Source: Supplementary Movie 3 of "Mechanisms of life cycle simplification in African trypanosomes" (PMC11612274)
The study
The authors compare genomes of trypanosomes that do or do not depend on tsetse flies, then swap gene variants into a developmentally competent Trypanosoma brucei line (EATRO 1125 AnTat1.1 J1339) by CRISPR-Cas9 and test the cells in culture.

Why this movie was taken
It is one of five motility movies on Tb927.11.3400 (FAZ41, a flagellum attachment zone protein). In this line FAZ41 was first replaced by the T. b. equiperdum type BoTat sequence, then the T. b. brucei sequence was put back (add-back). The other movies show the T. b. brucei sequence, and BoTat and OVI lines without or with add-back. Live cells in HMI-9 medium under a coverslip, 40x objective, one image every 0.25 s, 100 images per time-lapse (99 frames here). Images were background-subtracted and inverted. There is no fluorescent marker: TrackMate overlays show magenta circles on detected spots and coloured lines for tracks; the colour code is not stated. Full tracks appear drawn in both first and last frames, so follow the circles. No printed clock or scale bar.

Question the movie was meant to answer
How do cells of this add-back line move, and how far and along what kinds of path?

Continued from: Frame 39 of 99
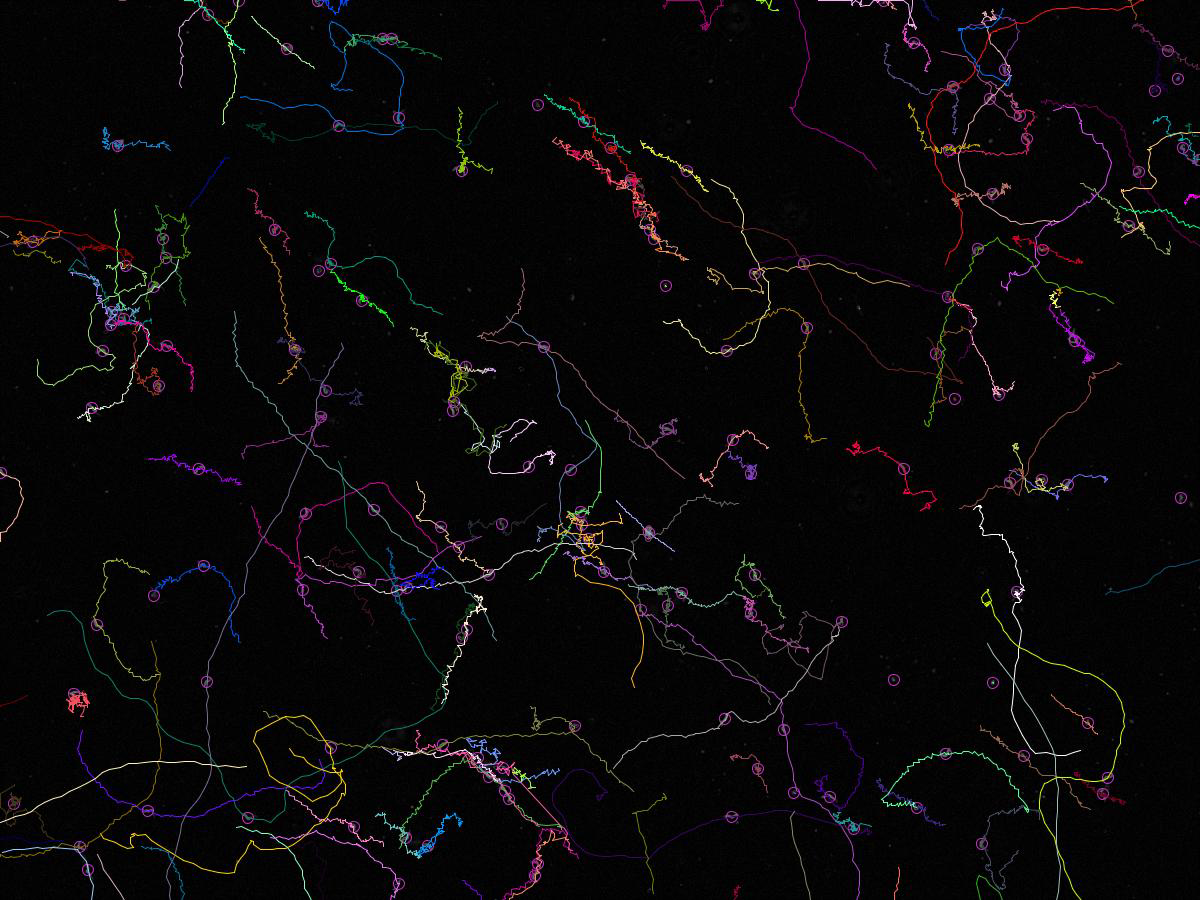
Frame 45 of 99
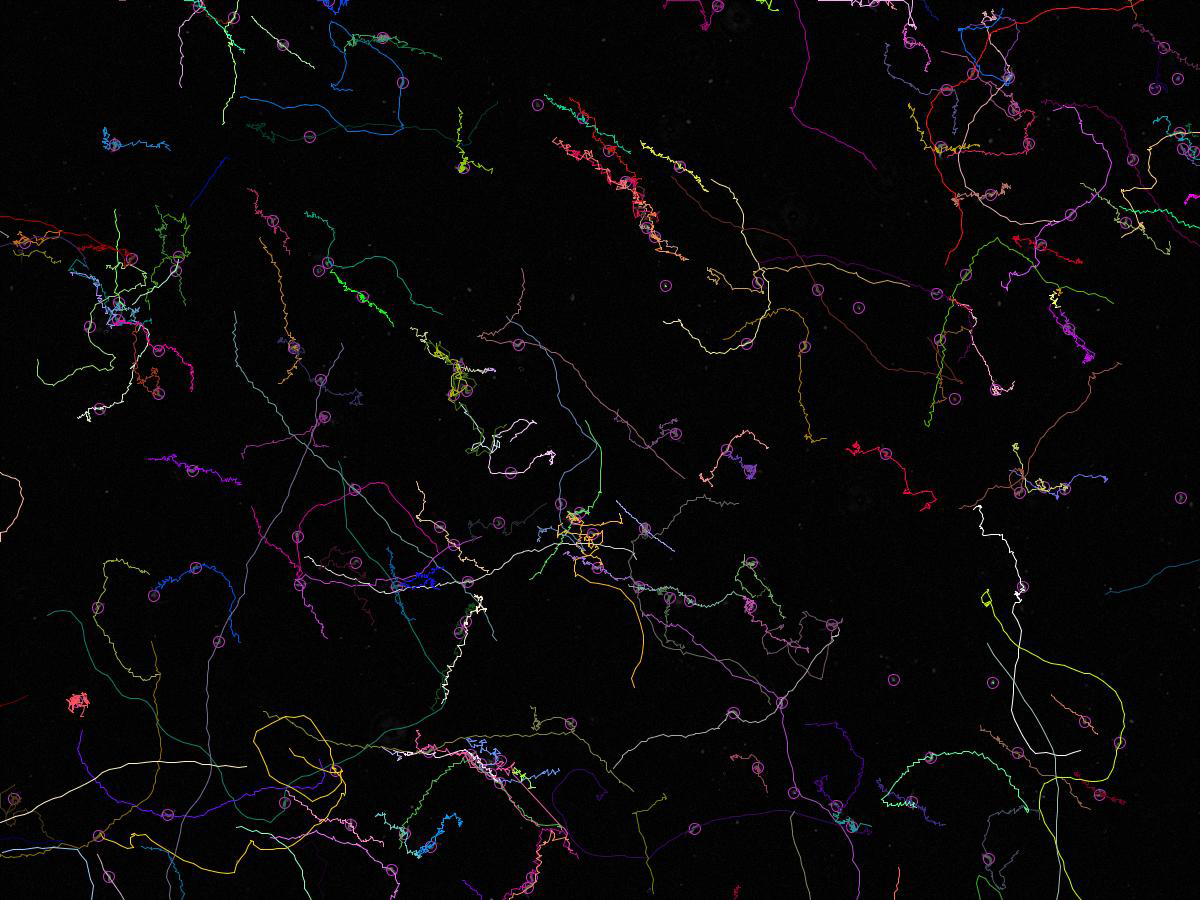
A slowdown at a bend can be brief: the top-left cell that slowed at its corner has left it on a new heading and covers about as much ground as the straight runner. Its flagellum has probably returned to regular tip-to-base waves without a full tumble, as tilting alone would not explain the new course.

The looping cell shows the reverse, shortening its steps and nearly halting where its loop meets other tracks. This second falter suggests an unsteady beat combined with a lasting turning bias, though tilting, or a mix-up with a neighbour where the tracks cross, could also contribute. Just left of it, another swimmer turns roughly a right angle while still advancing, so turning does not require a stop.

The straight runner keeps even steps, now about five seconds into the same general course seen since it was first noted. Most jagged-track cells creep the usual way, but one right of centre advances almost as far as slower runners, suggesting a short bout of propulsion, perhaps helped by drift.

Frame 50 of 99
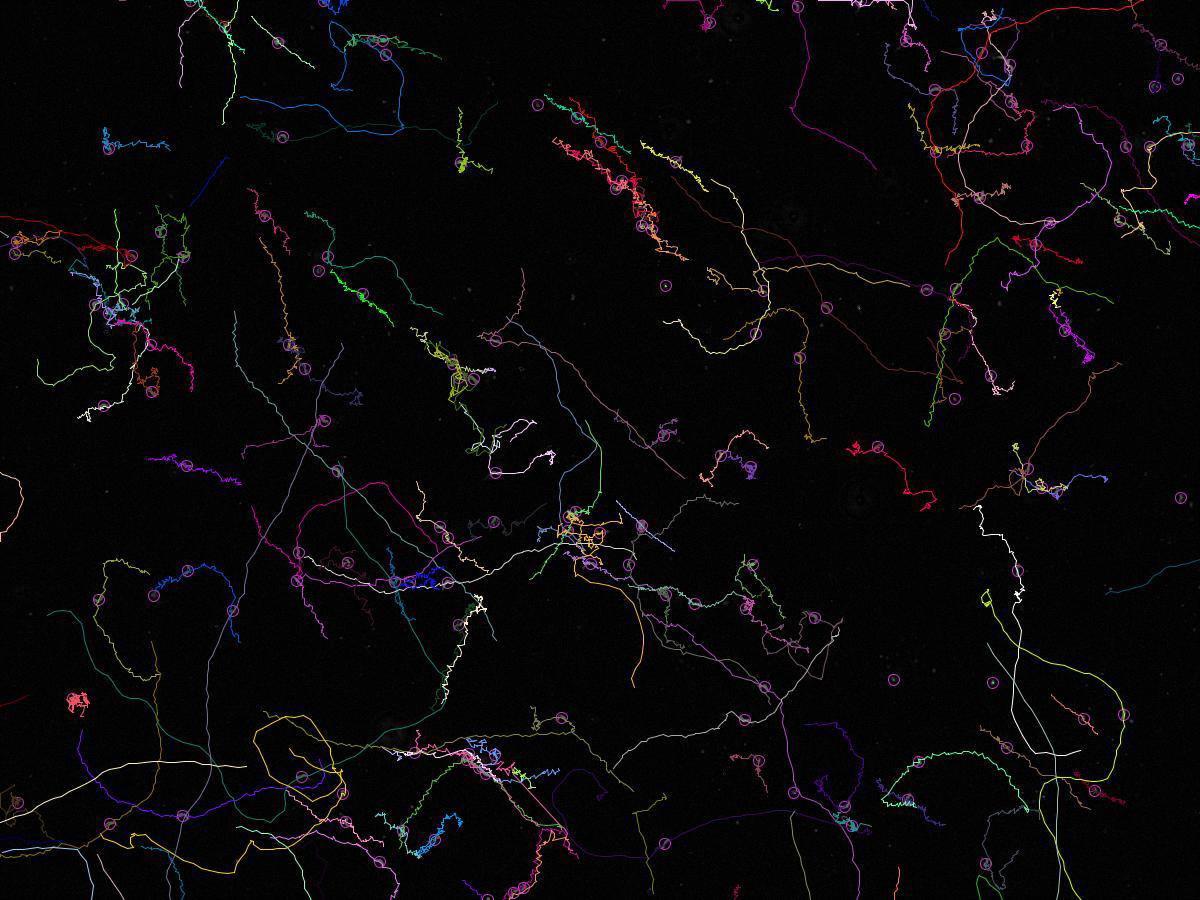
A run carries one cell into the central tangle. This swimmer comes down a smooth path from above and keeps steady steps throughout, entering the crowded spot at about the same pace as it bends to a diagonal heading. Its flagellum has therefore probably kept sending regular tip-to-base waves, and crowding alone has not stopped it. The earlier arrivals beside it shift only slightly, so neighbouring cells in one patch of medium differ in mode.

The right-side swimmer that lost its run moves off again after about five seconds near rest, at less than half its former speed. Its arrest was reversible, which argues against firm sticking.

The top-left swimmer rounds a second corner without an obvious halt, while its former neighbour runs straight on. At lower left the looping cell leaves its halt and moves on around the next bend, recovering from its second falter. Many jagged-track cells shift by similar small amounts in one direction, which favours drift over independent weak swimming. One modest swimmer below centre advances the opposite way, so its flagellum must outpull that drift.

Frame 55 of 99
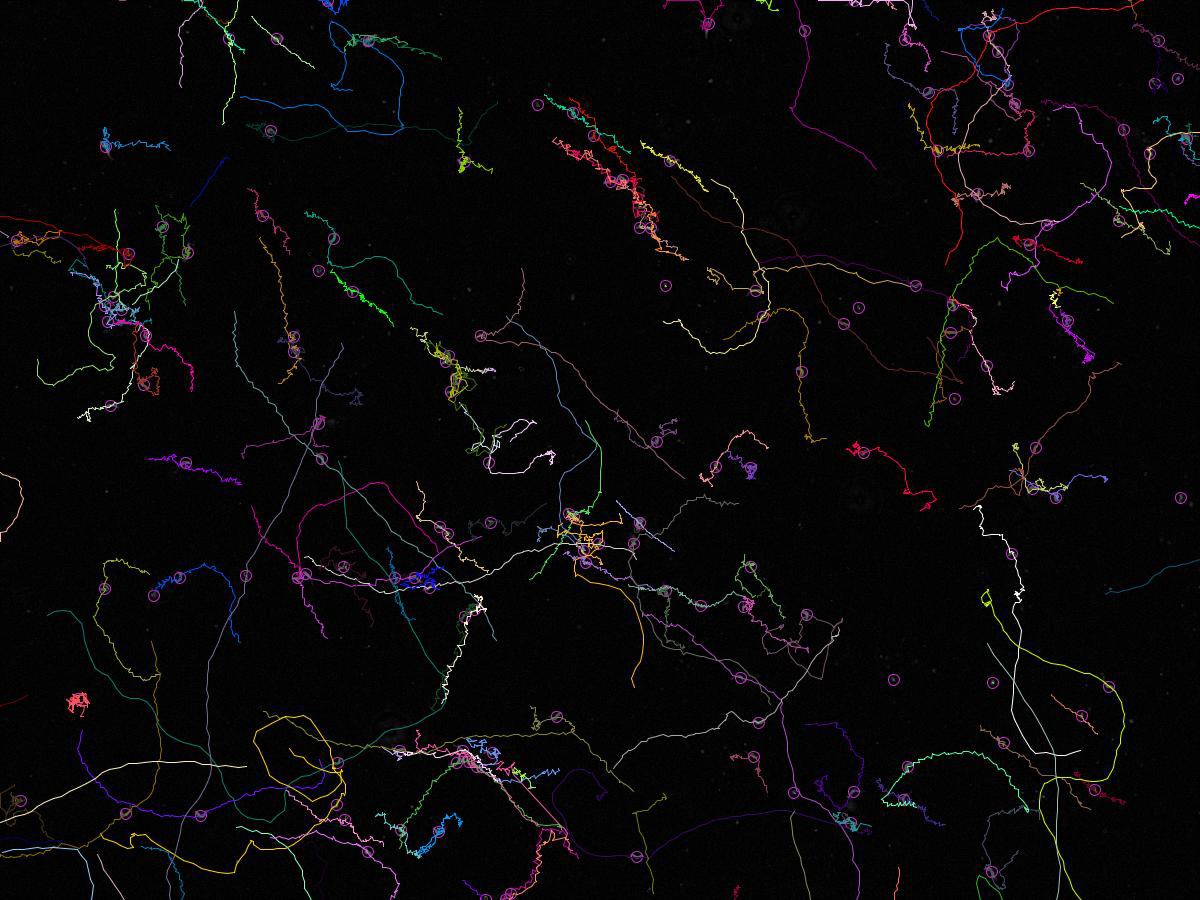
The swimmer that entered the central tangle from above drives diagonally through its middle for about a second and then halts abruptly, within one or two frames. Its steps stay even until the stop, so regular tip-to-base waves probably ended suddenly, through a pause or beat reversal; a collision or contact with the glass could do the same. Its neighbours make only small shifts, as before.

Right of centre, a cell moves from a compact, jagged part of its path onto a smooth stretch. Its flagellum has probably settled into regular waves, but the interval is too short to establish a full tumble-to-run switch.

At lower left, the looping cell falters a third time, almost stopping for about a second partway around a bend and then moving on along the same curve. The cell crossing the loop at this moment, about as fast as the straight runner, is the swimmer that came from the left side of the field. The straight runner keeps its course, and a cell at lower right rounds a broad bend without stopping. Most slow cells creep the usual way beside fixed spots, while a swimmer right of centre moves almost directly against that creep under its own thrust.

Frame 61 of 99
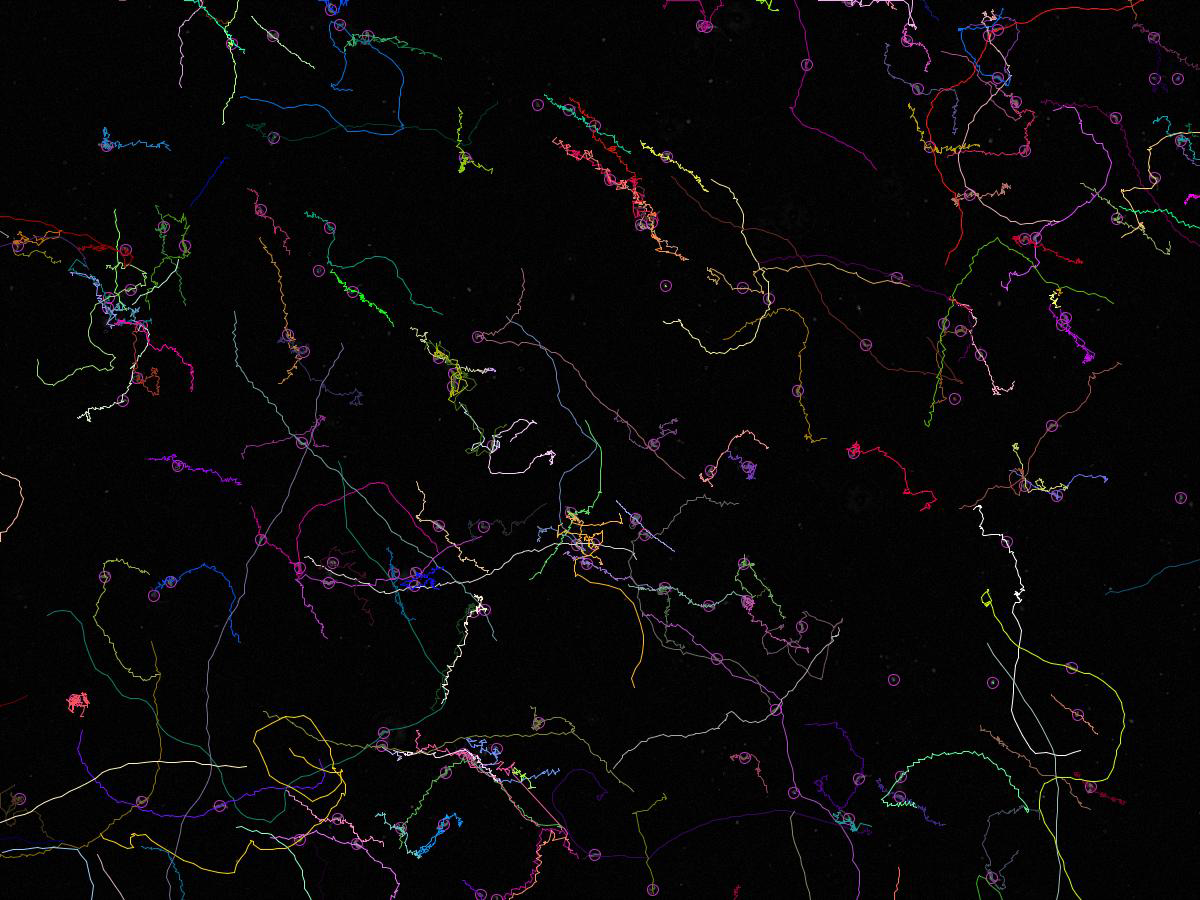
Arrest in the central tangle proves brief for one cell. The swimmer that halted there stays put for about a second and then begins to move back toward the side it entered from. Its flagellum was therefore probably switching its beat rather than held by adhesion. Trypanosomes hindered by close obstacles are known to reverse the beat and back out (PMC3499580); a U-turn would look the same at this resolution. Its neighbours remain nearly in place.

Sustained propulsion still marks the runners. The straight runner continues in even steps, and the lower-right cell goes on around its broad bend without slowing. At the lower-left loop, the swimmer that came from the left side of the field leaves quickly along a smooth path, while the looping cell resumes its run the other way. Both keep a beat strong enough to cover several times the ground of their slow neighbours.

Left of centre, two cells that have met where their paths cross move apart: one swims off at a modest pace while the other barely moves. Slow cells again creep mostly one way beside fixed spots.

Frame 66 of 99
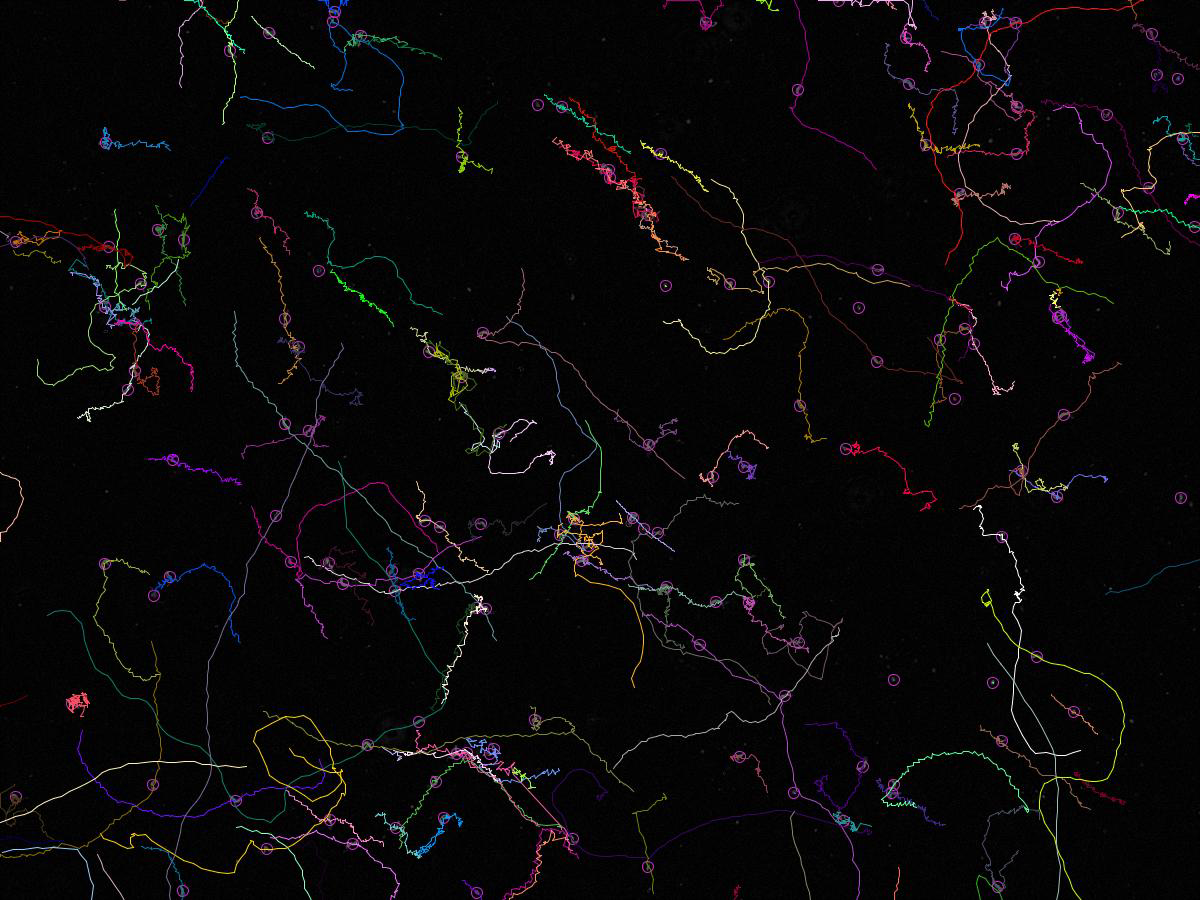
The swimmer that halted in the central tangle retraces its way out. For nearly a second it moves back along almost the line it entered by, at close to its entry speed, before slowing again at the tangle's edge. Run, one-second stop and reversed course fit beat reversal with backward swimming, known in other T. brucei work (PMC3499580), although the cell's front end cannot be told apart here, so a turn on the spot remains possible. Other tangle cells still gain almost no ground.

Close passes again leave swimmers running. At the junction above the lower-left loop, two close neighbours separate in opposite directions, which needs thrust from each flagellum. Left of centre, a slow cell that had overlapped a stuck spot has now crept clear of it.

The lower-right cell comes out of its broad bend onto a straighter course without slowing. Its turn was therefore not permanent, so a passing beat asymmetry or brief steering by the glass now seems likelier for this cell than a fixed curvature of its body. Slow cells creep the usual way, several-fold less than the fastest runners, while fixed spots hold position.

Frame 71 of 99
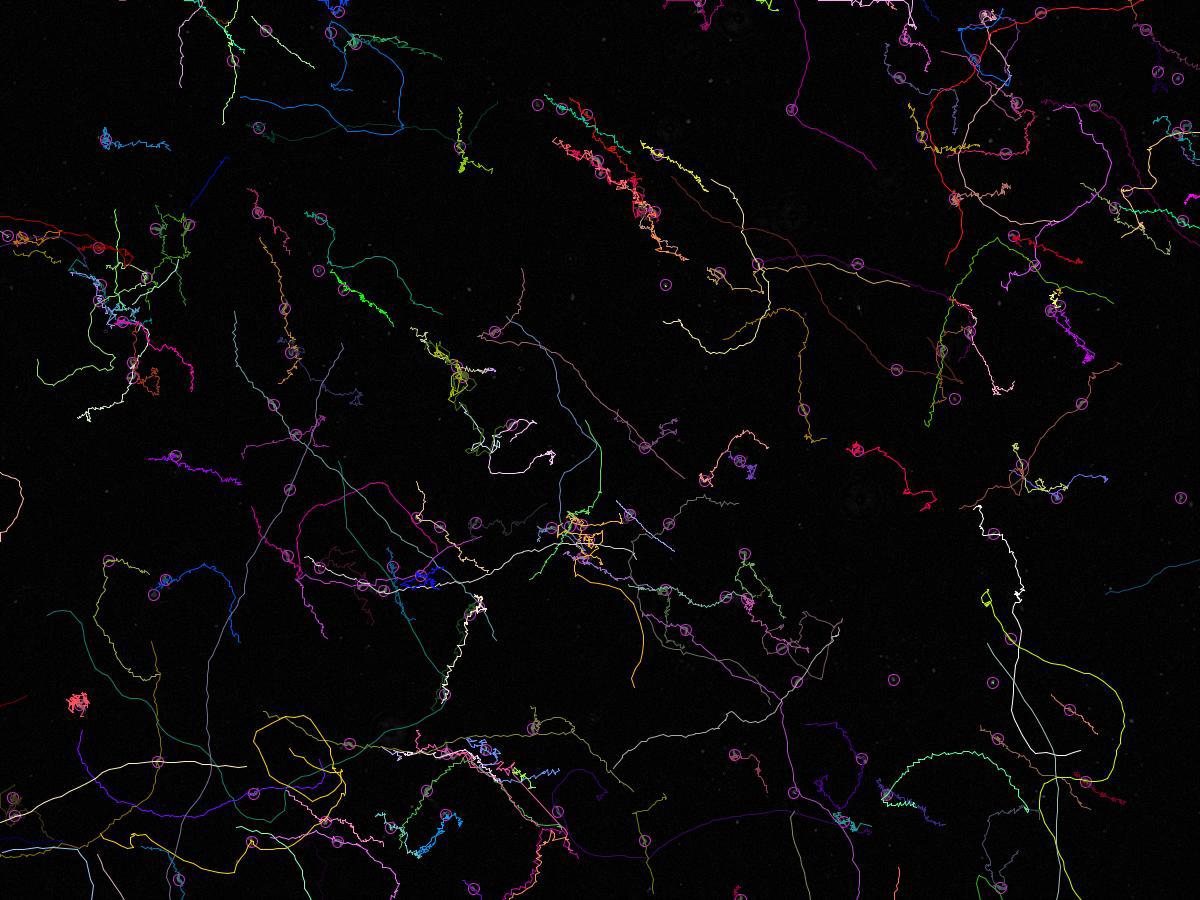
The central tangle starts to come apart. Two cells that had shared its upper edge separate, one heading off to the right against the usual creep and the other down the opposite side, while the swimmer that reversed earlier leaves on the left. Their flagella have probably returned to net forward beating, so the long standstill at the upper edge was not permanent adhesion; a spontaneous return to regular waves is the simplest reading.

Directed swimming also survives a sharp change of heading. The cell that left the lower-left loop covers about the most ground in the field, then swings from sideways to upward at the foot of a jagged track, its steps shortening only slightly. Its flagellum therefore probably keeps sending tip-to-base waves while beat asymmetry or nearby glass turns the body; a tumble should have cost it more ground.

The straight runner, now followed for nearly 12 seconds, still takes even steps but each is about a quarter shorter than at first, so it holds its heading while its thrust, or its depth above the glass, changes. The lower-right cell holds its straighter course at similar speed, and above right of centre two modest swimmers again travel in opposite directions. Slow cells and fixed spots behave as before.

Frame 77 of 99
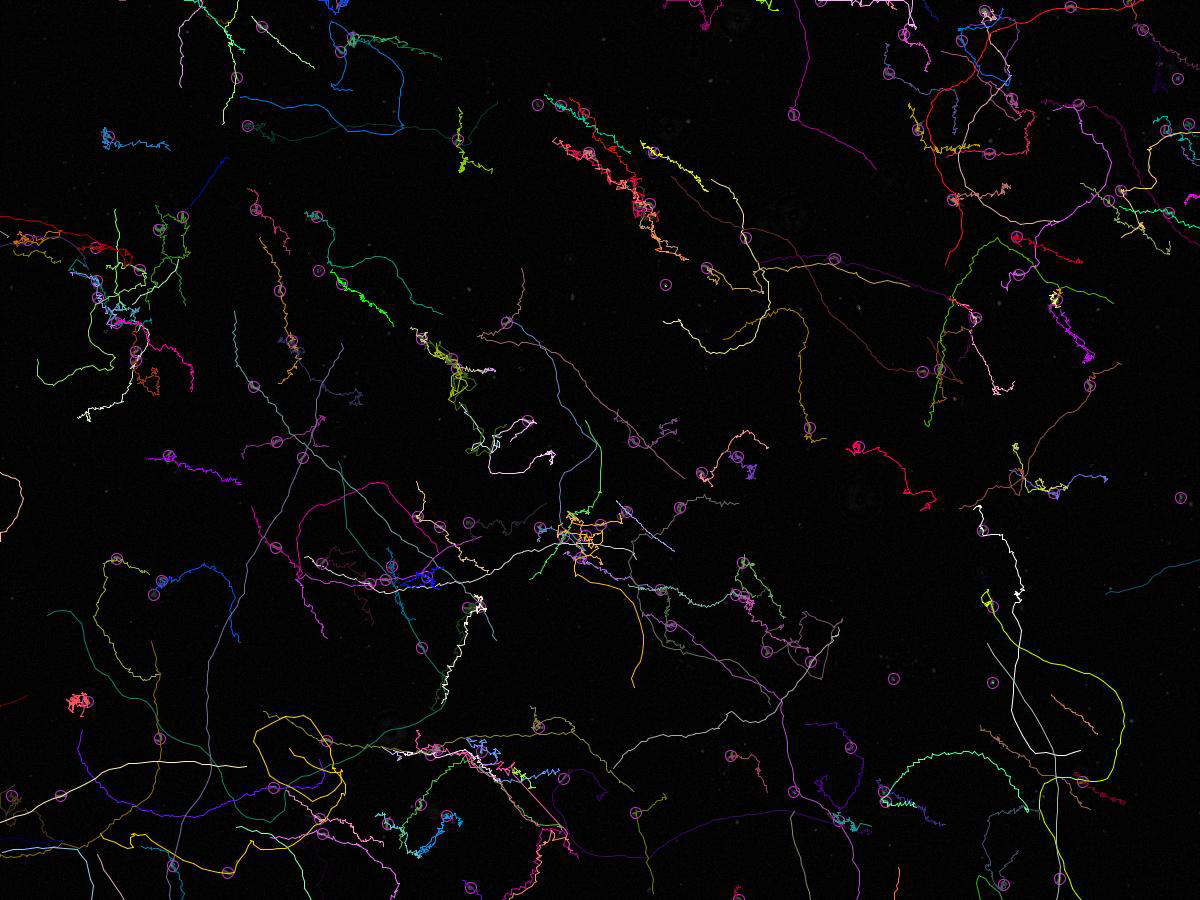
Regular propulsion carries on through the sharp turn seen earlier. The cell that left the lower-left loop swings up past the foot of the jagged track, bends diagonally onto a smooth path and takes nearly even steps for the whole 1.5 seconds, so its flagellum probably never stopped sending tip-to-base waves. This strengthens the case for steering by a brief beat asymmetry or nearby glass rather than a tumble. A runner at far left covers ground quickly in nearly the opposite direction to the looping cell, which now swims below its old loop, again beyond what drift could do.

The lower-right cell gains somewhat less ground than these and reaches the small knot in its track. A stall or reorientation may follow, but it has not yet been shown, and this knot lies far from the central tangle. The straight runner keeps its course. Cells keep leaving the tangle: one moves right, one downward and one sits clear on the left, each on its own heading, so they separate by weak swimming rather than being carried off together. Most slow cells creep as before.

